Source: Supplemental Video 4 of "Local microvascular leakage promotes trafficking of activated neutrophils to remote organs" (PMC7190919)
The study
The authors use confocal intravital microscopy of the cremaster muscle in living, anaesthetised mice to follow, in 3D over time, how neutrophils interact with venule walls and how well those walls hold back plasma tracers during acute inflammation.

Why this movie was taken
It shows a post-capillary venule of a LysM-EGFP-ki mouse given local IL-1β (50 ng) about 2 h before imaging, then topical histamine (30 µM), used as a permeability-enhancing stimulus. Neutrophils are the GFP-bright cells (green). Endothelial cell (EC) junctions are labelled in vivo with AF647 anti-CD31 antibody (red). A 75 kDa TRITC-dextran tracer, injected i.v. 3 min after acquisition began, is shown as blue pseudocolour intensity and reports where plasma tracer is. The movie opens with a text card and has more than one part; a later part shows only the green and red channels. The exact panel layout, frame interval and scale are not known here.

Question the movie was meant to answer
After histamine is added to IL-1β-treated tissue, where is the dextran over time, and how do neutrophils move relative to the EC junctions?

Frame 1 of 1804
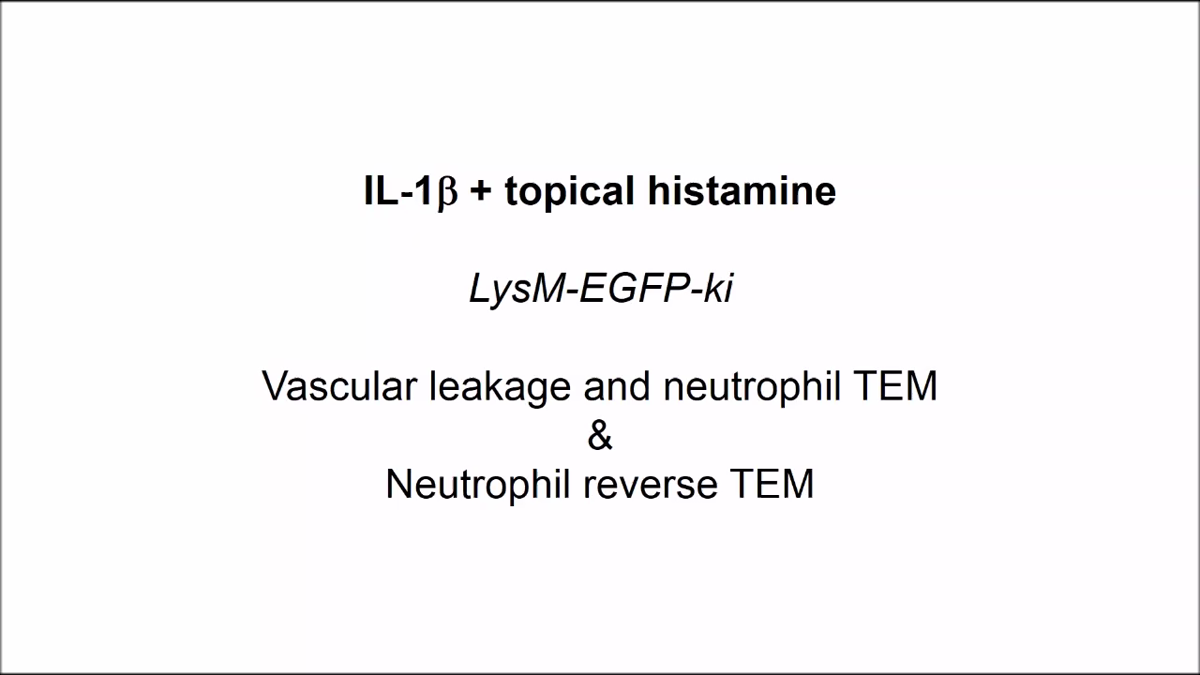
The system is a post-capillary venule in mouse cremaster muscle, the segment where neutrophils leave the blood and where histamine acts most strongly. A single layer of endothelial cells, backed by pericytes and basement membrane, forms its wall. VE-cadherin holds the endothelial junctions closed to large plasma proteins, and CD31, labelled here, marks their outline. From other work, IL-1β makes the endothelium display selectins, ICAM-1 and chemokines, so neutrophils roll, arrest, crawl and cross mostly between endothelial cells (transendothelial migration, TEM). Histamine, through endothelial H1 receptors, raises calcium and actomyosin tension and loosens VE-cadherin contacts within minutes.

The experiment combines the two: recruited, LysM-EGFP-bright neutrophils meet a junction that is being opened. The 75 kDa dextran, somewhat larger than albumin in mass, should stay largely in plasma while the barrier holds, and appear outside the wall if it fails. Leak could also wash out chemokine gradients that direct neutrophils outward, which is my guess at why the two are filmed together.

No tissue is visible yet: the opening card only names the treatment and announces leakage, TEM and reverse TEM, in which a neutrophil goes back toward the lumen. From the protocol, the venule should already be about two hours into IL-1β inflammation, but its barrier state remains to be seen.

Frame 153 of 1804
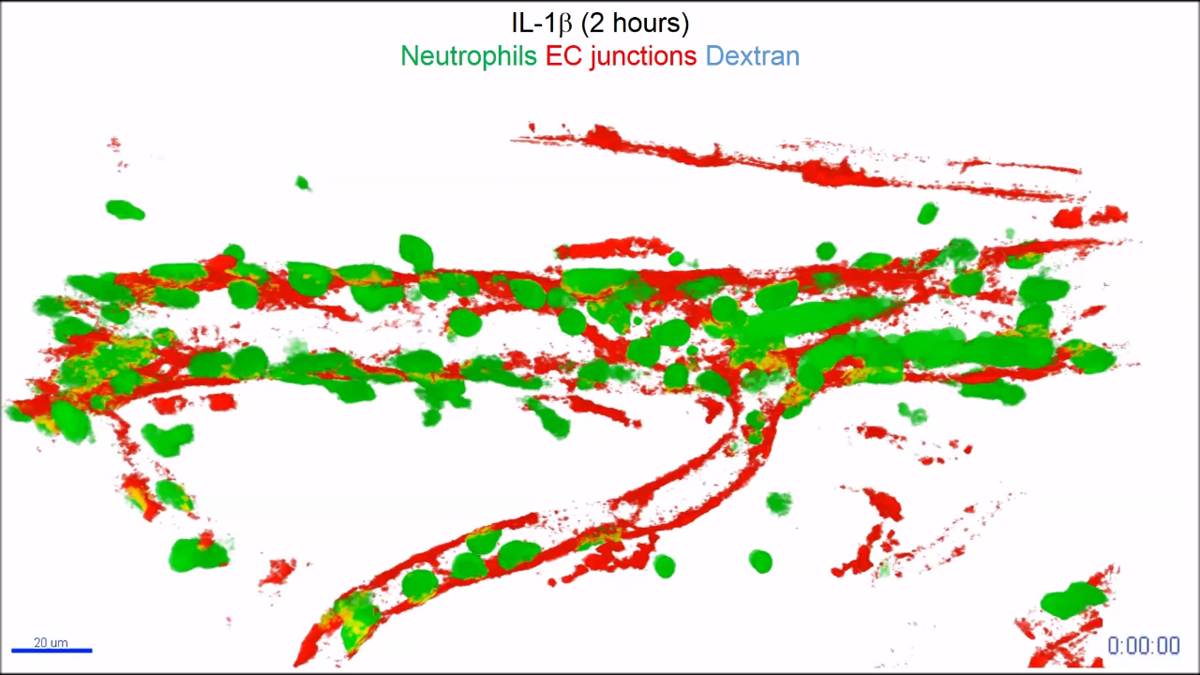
The venule is already well into IL-1β inflammation as the clock starts. Neutrophils crowd its wall along both sides, many flattened against the CD31-labelled junctions, as expected of cells held by endothelial adhesion molecules. They are densest where a narrower side vessel joins; disturbed flow or more adhesive endothelium there could explain this, but that is a guess. GFP-bright bodies tens of micrometres long lie downstream or upstream of this confluence; they are too long for one neutrophil, so they are probably rows of cells or flowing cells smeared during the scan.

A smaller number of neutrophils sit in the tissue away from the wall, suggesting that some TEM preceded filming. A single time point cannot show which cells are crossing, or in which direction.

No dextran is visible, which fits its injection three minutes later, so its absence says nothing about the barrier. The label names only IL-1β, making this the baseline before any histamine response.

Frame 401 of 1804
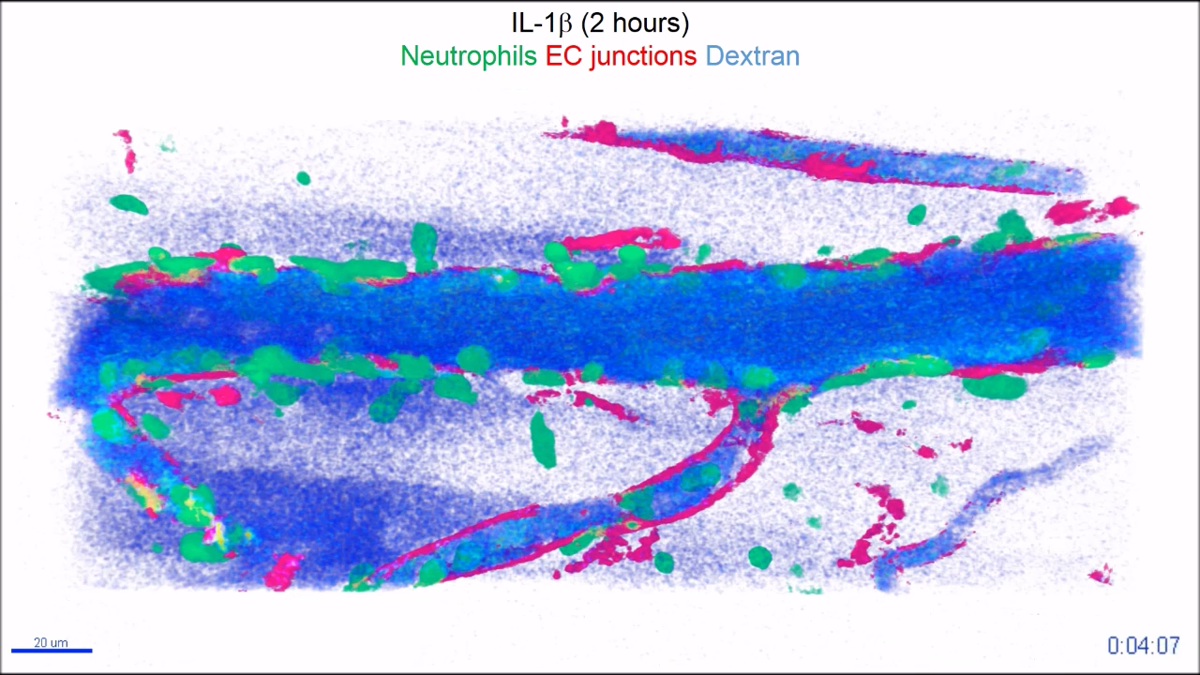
This IL-1β-inflamed venule may already be letting plasma out before any histamine is announced. In the first volume after injection, dextran fills the main lumen with only a trace outside; in the next, at 4:07, it is spread through the interstitium, strongest beside the wall and in a broad patch between the two side branches. The luminal signal barely changes between the two, so a brighter display or scattered light alone is an unlikely explanation. The case is not firm, because the first volume may have been caught while tracer was still arriving, and out-of-focus vessels could contribute to the patch. In another IL-1β-treated venule of the same study (Supplemental Video 5), dextran stayed in the lumen for about 15 minutes until histamine. Junctions loosened by IL-1β or by crossing neutrophils are a plausible route, but no CD31 gap is resolved.

The larger side branch fills one volume late, first near the confluence. Its flow is probably slow, unless that part was scanned before the tracer arrived.

Before injection, the long GFP bodies gave way to separate cells crowding the venule, favouring packed or flowing neutrophils. Dextran now masks those inside, so their disappearance is not detachment; wall-associated and tissue neutrophils persist.

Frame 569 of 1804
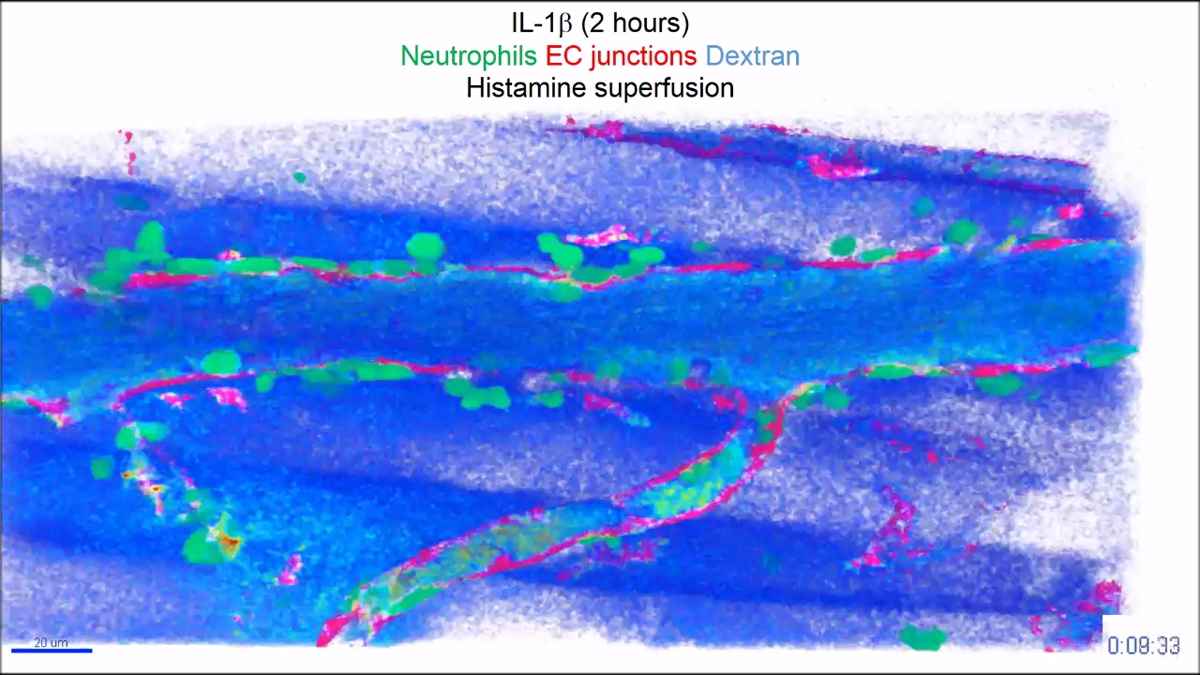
Histamine has probably turned a modest tracer haze into a general failure of the venular barrier. Tissue dextran changed little from 4:07 to about 7:00, even just after the histamine label appeared at about 5:40. It begins to rise at 7:20, and by 8:36 it floods the interstitium; at 9:33 it still fills the tissue, beside the small, neutrophil-lined side branch nearly matching the lumen. A 2–3 minute delay fits H1-driven contraction and loosened VE-cadherin; in mouse ear, histamine also raises venular leak by increasing blood flow (PMC4497677). Dextran already outside contributes. The view also shifts, but the lost lumen-to-tissue contrast argues against brightness alone. CD31 lines remain largely continuous, so any openings are too small, brief or deep to resolve.

The dextran forms long bands between paler strips, probably following spaces between muscle fibres. The earlier patch belongs to this pattern, so an out-of-focus vessel now seems less likely.

Many neutrophils still line the wall, but no reverse crossing can be followed. In the larger side branch, two elongated neutrophils lie within the lumen at 8:36, and dextran reaches the upper part of its intensity scale there. Tracer is therefore more concentrated than in the main venule, probably because flow is slow or few red cells displace the plasma.

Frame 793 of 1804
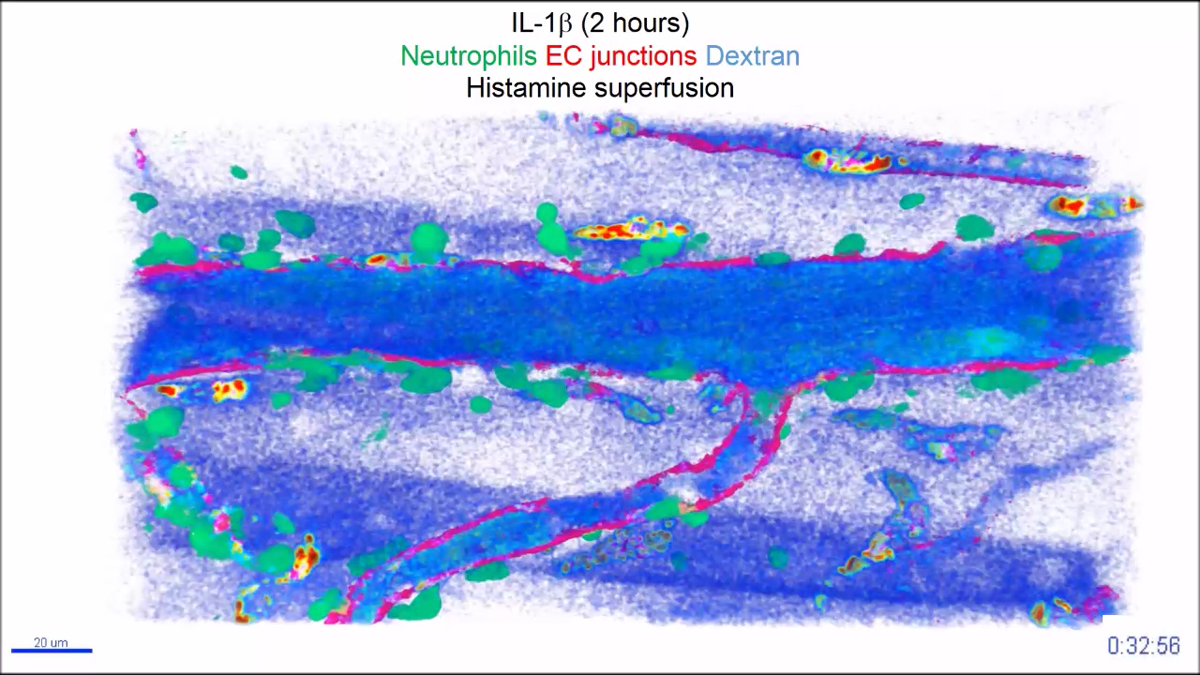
The venule's barrier is probably recovering while the tissue clears the leaked dextran. Interstitial dextran peaks at about 12–13 minutes. The paler strips then begin to clear from about 15 minutes, while the bands between fibres hold to about 25 minutes before falling, so by 32:56 the lumen stands out again. The luminal signal hardly changes, so general fading cannot explain it all, although the lumen is near the limit of what the display shows. Known histamine responses are transient as VE-cadherin contacts re-form; washout by superfusate or lymph must then exceed any continuing leak. The failure I described was thus temporary.

Meanwhile dextran concentrates in elongated or branched cells beside the venule, brightening as their surroundings clear. They are probably perivascular macrophages endocytosing the tracer; several already carried anti-CD31 signal, perhaps captured antibody.

The larger side branch holds its most concentrated dextran toward its far end between about 11 and 20 minutes, then falls to the level of the main lumen by 32:56, consistent with slow flow that later improves. Neutrophils are now seen mostly outside the CD31 lines, rounder and more dispersed, and gather around the small side branch, although dextran still masks those inside the main lumen. This favours continued outward migration, but individual crossings, forward or reverse, cannot be followed at this spacing.

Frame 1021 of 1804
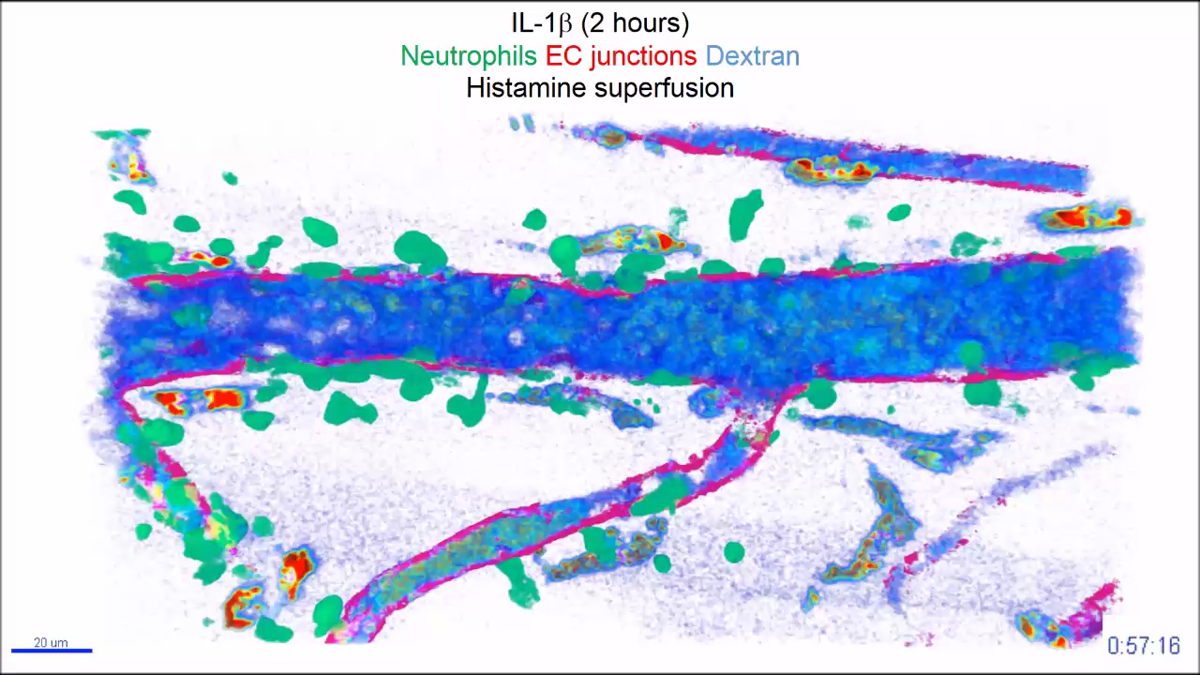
The venule now holds its tracer well, supporting recovery of the junctional barrier after the histamine response. Interstitial dextran falls steadily and is almost gone by 57:16, while the lumen stays filled and the perivascular cells, probably macrophages, keep or gain signal. Fading alone would not spare those compartments, so washout or lymph drainage is probably outpacing a now small leak. The cells' fixed positions and patchy, concentrated tracer strengthen the case for endocytosis.

Blood flow may be slowing. From about 53 minutes the main lumen turns mottled, and rounded dextran-poor spots appear, probably blood cells excluding tracer and moving slowly enough to be resolved. In the larger side branch, dextran brightness rises and falls near its far end, so the restored flow I inferred may be unsteady.

Neutrophils still line the outer wall, and several in the tissue become elongated or extend protrusions, consistent with interstitial crawling. Tissue entry thus outlasts the leak, but no reverse crossing is resolved.

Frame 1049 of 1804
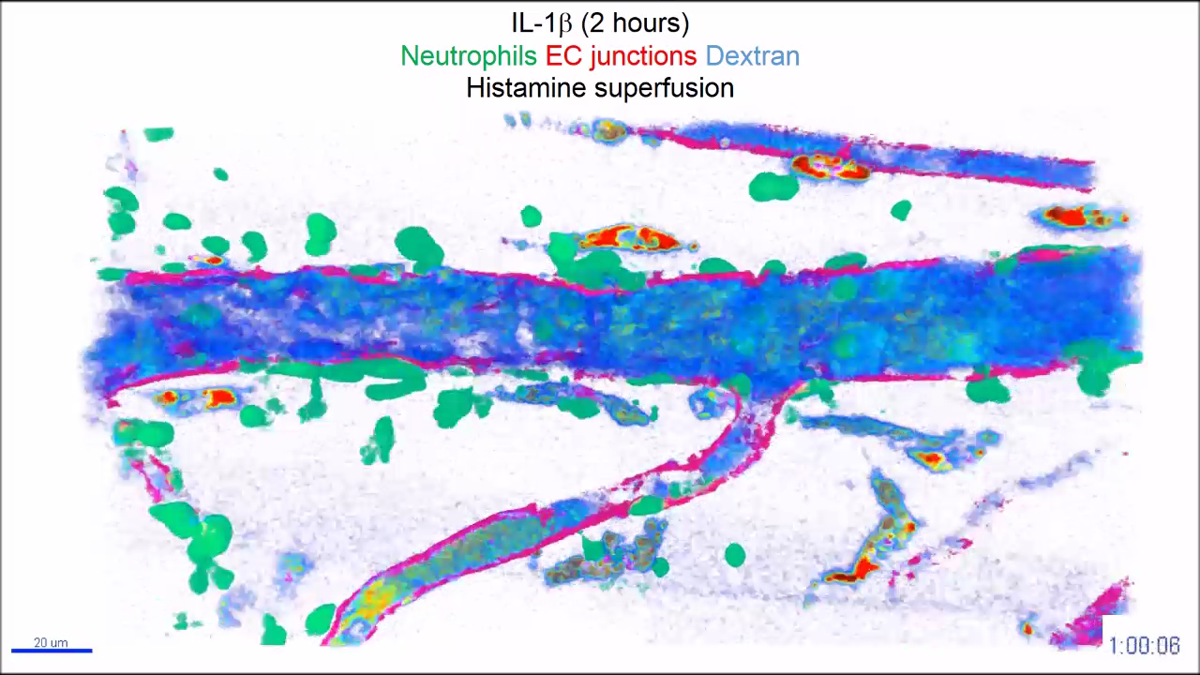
Neutrophils are now crawling along and away from the venule with the barrier largely closed, since the interstitium stays almost free of dextran. Beneath the main venule, one neutrophil leaves the wall-associated group, elongates and moves roughly 10 µm deeper in under three minutes. Another, on the opposite side, rounds up and moves a similar distance away. Others stretch along the outer wall; these may be crawling between endothelium and pericytes, but pericytes are unlabelled. All this fits onward migration after TEM. No cell clearly re-enters the lumen.

Two tracer-loaded cells near the small side branch fade as its CD31 outline also thins, while similar cells elsewhere stay bright or brighten. That corner is probably drifting out of the imaged volume, so this is not evidence of dextran release, and neutrophil positions there are uncertain.

The lumen remains filled but streaky, and dextran brightens at the larger branch's far end, fitting the uneven flow suggested earlier.

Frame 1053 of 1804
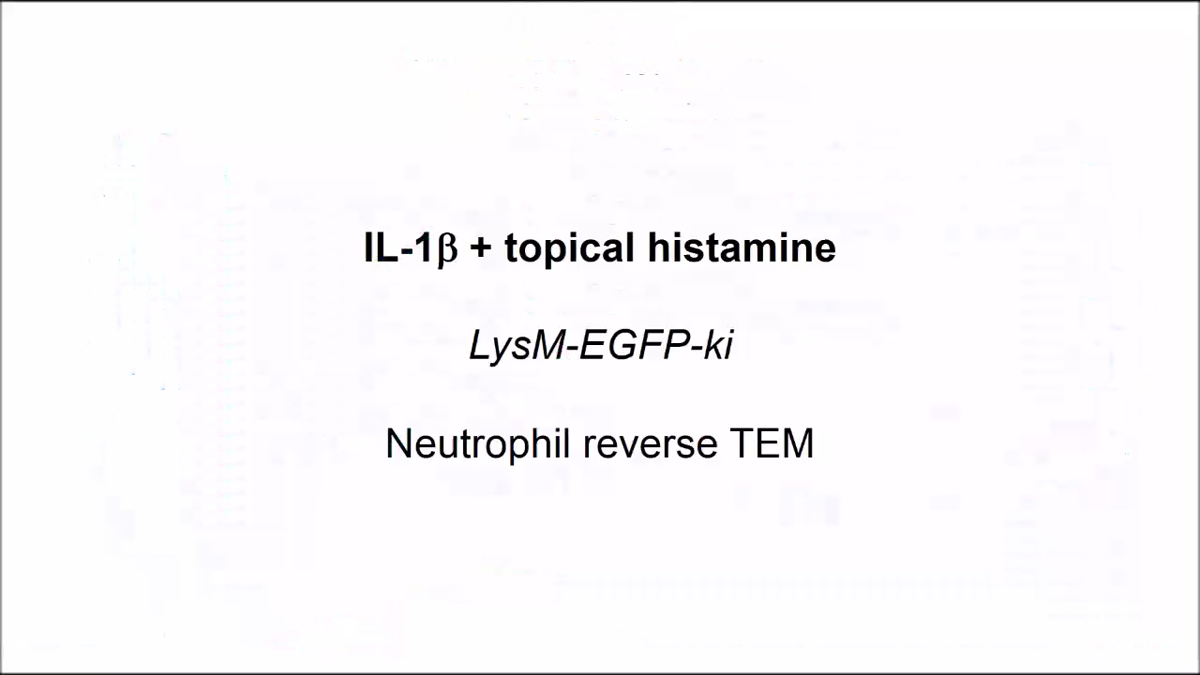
No tissue is visible now, so neither the barrier nor the neutrophils can be said to have changed. The venule was last seen at 1:00:06 with dextran held mainly in the lumen and in probable macrophages, and with neutrophils still along the outer wall. The new card announces reverse TEM, which is the authors' reading of the coming footage and not yet evidence.

In reverse TEM, a neutrophil that has entered or passed an endothelial junction turns back into the lumen. In other work, this is favoured by loss of the junctional protein JAM-C, and returning neutrophils can reach distant organs. Here, the earlier leak may have carried tissue chemokines into the blood, weakening or reversing the outward cue; that remains my guess. Support would require one neutrophil followed continuously from outside or within the CD31 line to the luminal side, since a cell merely passing above or below the wall could mimic it.

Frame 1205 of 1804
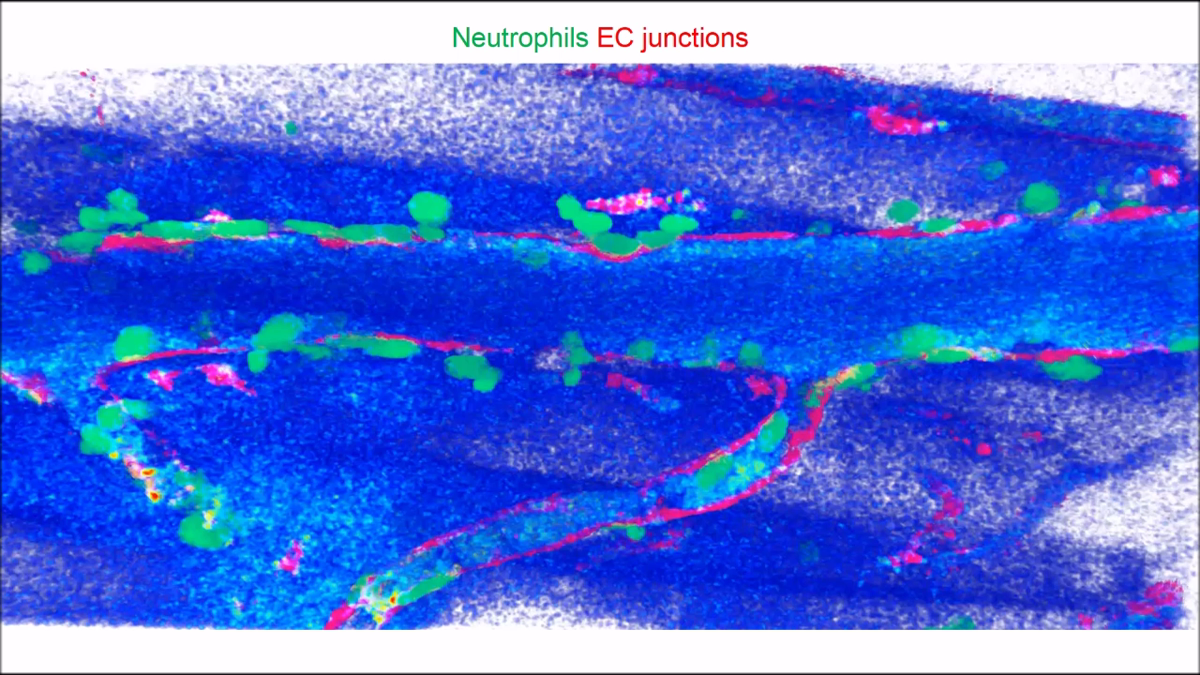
The venule is shown again with dextran widespread in the interstitium: this footage goes back to the height of the histamine leak, not to a second leak after one hour. No clock is shown, but the neutrophils, CD31 lines and tracer bands lie as they did at 8:36, about three minutes after histamine was announced. Intense tracer deposits beside the small side branch are consistent with uptake already under way by probable macrophages.

Neutrophils are caught at several stages of wall passage. Many lie flattened just outside the CD31 line, and on the wall opposite the branches a cluster sits in an inward dimple of that line. These cells are probably beneath the endothelium, pushing it lumenward while basement membrane and pericytes resist outward movement; this would place them where reverse TEM could begin. On the other wall, between the branches, several overlap the CD31 line or lie on its luminal side, and two elongated cells lie inside the larger branch. They could be entering, returning or simply adherent: one time point gives no direction, so reverse TEM is not yet shown.

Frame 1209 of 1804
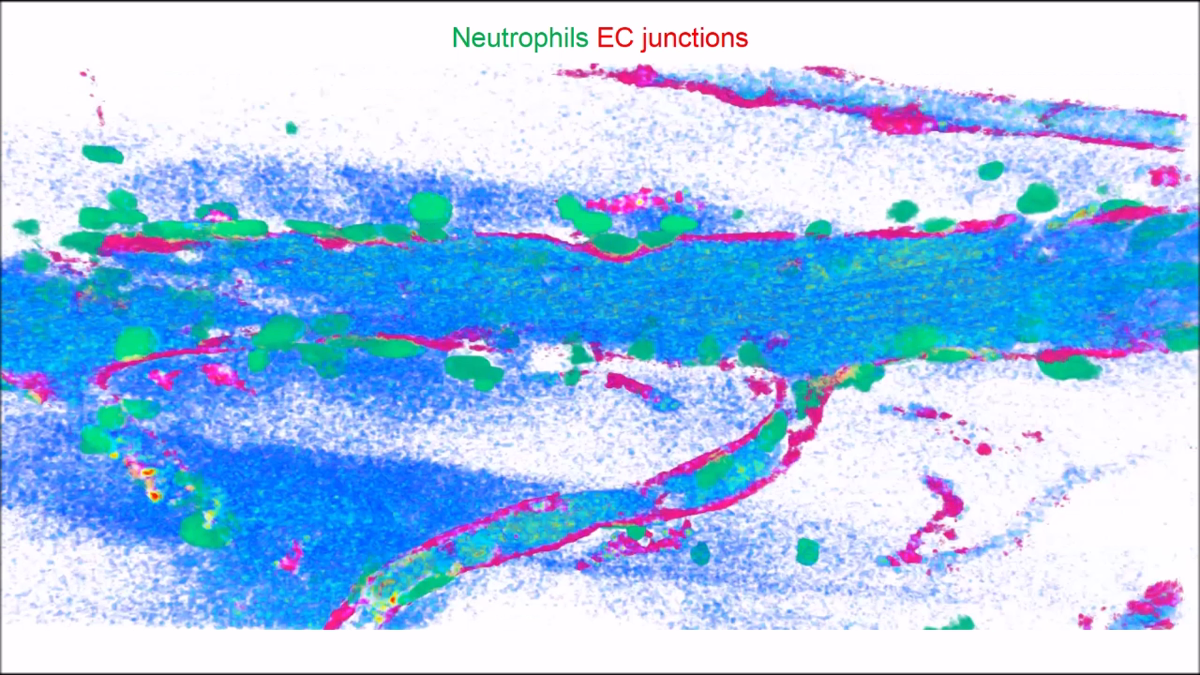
The venule has not changed its barrier here: the visible neutrophils keep the same shapes and positions, including the cluster in the dimpled wall and the elongated cells in the larger branch. Cells this motile would have shifted over the tens of minutes that dextran clearance took earlier. The sudden loss of interstitial tracer, with a brighter lumen, is therefore a change in how the dextran is displayed, not washout or junction resealing.

The faintest tracer is removed first, so what remains shows where leak is densest. Dextran still marks the patch between the side branches and a band along the opposite wall, consistent with uneven leak along muscle-fibre spaces. This is still the same moment of the histamine leak, so the pale tissue must not be read as a barrier that holds.

With less dextran masking, several tissue neutrophils and CD31-bearing perivascular cells stand out. They were probably hidden, not newly arrived. No neutrophil crosses the CD31 line in either direction.

